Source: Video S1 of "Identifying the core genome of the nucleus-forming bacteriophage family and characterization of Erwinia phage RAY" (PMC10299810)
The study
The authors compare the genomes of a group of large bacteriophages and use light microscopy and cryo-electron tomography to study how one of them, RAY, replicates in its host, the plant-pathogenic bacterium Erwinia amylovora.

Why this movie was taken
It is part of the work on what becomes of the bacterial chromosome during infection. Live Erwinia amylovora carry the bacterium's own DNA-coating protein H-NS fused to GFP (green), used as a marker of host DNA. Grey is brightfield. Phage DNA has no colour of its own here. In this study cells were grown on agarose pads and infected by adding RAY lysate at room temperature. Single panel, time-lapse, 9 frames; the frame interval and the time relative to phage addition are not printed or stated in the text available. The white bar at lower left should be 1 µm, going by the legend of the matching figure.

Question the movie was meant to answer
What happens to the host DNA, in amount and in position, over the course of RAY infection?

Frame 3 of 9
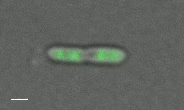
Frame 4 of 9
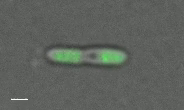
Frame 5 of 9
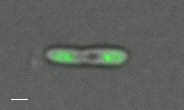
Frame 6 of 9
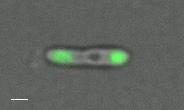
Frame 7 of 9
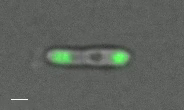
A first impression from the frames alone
The nucleoid in the sister without a visible body clears the centre one frame later, without contact. Seen: the right nucleoid draws back in frame 4. The left one stays extended in frame 4, then its inner edge retreats sharply in frame 5 and it compacts through frame 7, although the visible body never touches it and even moves away. The H-NS-free zone becomes several body lengths long. Inference: a diffusible cause (a phage protein, or host transcription or translation shutdown) may cross a still open septum; unseen virions or ribosome-rich material may fill the space; or the left sister may carry a second, invisible infection.

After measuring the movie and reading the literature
Far chromosome shrinks away from untouching viral body
In the one filmed infected cell, the chromosome mass on the far side of the division neck shrinks toward its pole while the visible viral compartment stays at least a third of a micrometre away; what drives the retreat was not tested.

What could not be tested comes first. The files supplied contain one cell with a host-DNA marker. Ribosomes, capsids, total DNA and cytoplasmic continuity are not labelled in it, there is no uninfected time-lapse, and Video S2 lacks a DNA marker. Cause therefore cannot be settled, and all timing rests on 1 of 1 cell.

What is seen: the left chromosome, beyond the neck from the dark phage body, shortens from 24 to 19 px between frames 4 and 5 and its inner edge retreats 0.35 um, with thresholds agreeing and total green level. The visible body stays at least 6 px (0.35 um) away even at the faintest usable green level, and the gap then grows. The first reader's core observation on the left side holds.

What needs correcting: the delay is not simple. The right chromosome starts earlier but makes its largest step at frame 6, after the left. Nor is the right side plainly touched: it clears the body by 4 px or more at frame 5, before that step, though at frame 4 faint green overlaps the body edge by 1.5 px, so brief contact there is not excluded. No travelling signal can be claimed.

The neck widens from 0.85 to 0.93 of flank width at a fixed place, which suggests an unsealed, stalled division; it is indirect. No second dark body shows in the left gap, where the same filter finds the real one at 17-24 SD, but the area under GFP cannot be searched.

The most economical cause is expanding ribosome-, polysome- and later virion-rich cytoplasm. Another RAY-infected cell's tomogram shows such material beside the phage nucleus, the authors draw virions there, Asesino's virion proteins lie there, and ectopic polysomes alone displace nucleoids in E. coli. Host shutdown is a serious rival, since drugs contract nucleoids within minutes. I give 0.4 and 0.3.

The source paper already reports this cell's DNA as 'pushed to the poles and compacted' (Fig 3D). Among three infected H-NS stills in Fig 3C, the one with the phage nucleus between two nucleoids shows gaps on both sides. Its article PDF and supplement add no measurement in the parts read. What remains new is small: a measured gap, a timing and a neck change in one cell. They mildly qualify 'pushed' for the left chromosome only. This is a modest new case of known nucleoid exclusion and compaction.

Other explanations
1. Host transcription/translation or transertion loss. For: drugs contract E. coli nucleoids in 3-10 min without contact (PMC4488752; PMC12009437). Against: 20-30 min of rifampicin expands them, whereas compaction here persists; translation block does compact at 10-20 min, so this rival is not refuted. About 0.3.
2. A phage DNA-binding protein. For: gp094 (XRE) sits on host DNA (Fig 4C). No compaction assay found. About 0.1.
3. Direct push by the phage nucleus, the literal reading of 'pushed to the poles'. For: possible contact with the right nucleoid at frame 4. Against: the left never comes closer than 6 px, and the right is 4 px or more clear at frame 5, before its largest step. About 0.08 for both; contributing on the right only is more likely.
4. Hidden second infection on the left. For: unreliable 11 SD spot at frame 5. Against: it does not persist and nothing shows in the gap; an early vesicle under the GFP is not excluded. About 0.07.
5. Ordinary nucleoid segregation. For: two nucleoids and a neck at frame 1; no uninfected time-lapse control. Against: length falls about 40-55% and the neck relaxes. About 0.03.
6. Display or compression artefact. Against: thresholds agree and frames match Fig 3D by eye. About 0.02.

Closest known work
Nearest: PMC10299810 (source, opened): same cell, already reports polar compaction. Left as new: only the measured gap to the visible body, the left/right timing and the neck widening, in 1 cell.
PMC11724907 (opened, passages): Asesino, same host; host DNA kept, virion proteins between nucleus and nucleoids; two nucleoids in 65% (n=108) of RAY-infected against 43% (n=109) of uninfected cells. No compaction time course in the passages read.
PMC7589130 (opened, passages): phiKZ; the host nucleoid shifts to the pole opposite the small round phage compartments within 5 min, then to the periphery: displacement before a large nucleus. Fixed cells, other host.
PMC12187137 (opened, passages): ectopic polysomes compact and displace nucleoids; uninfected E. coli.
PMC4488752, PMC12009437 (opened, passages): drug shutdown contracts nucleoids.
PMC12908238 (opened, passages): review; RAY and PCH45 keep the host chromosome. The PCH45 primary paper was not returned by my searches and was not read.

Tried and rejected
The first axis and pole finding failed in most frames; its edge numbers were discarded, keeping only scale bar and frame differences. The dark-spot pick in frames 1-3 of a check is noise; body positions are used from frame 4 only. The neck position in a check drifted in late frames, so the neck was remeasured at a fixed place: the trend held. My first claim that the right nucleoid is also never touched was narrowed: at the lowest green cut it overlaps the body edge by 1.5 px in frame 4. The 11 SD spot under the left GFP in frame 5 was not accepted as a second infection, since the right nucleoid gives 10.5 in frame 3 and the spot does not persist. DNA amount was not read from the 8-bit green; the frame 9 fall has no bleaching control. Figure stills could not be measured, only viewed.

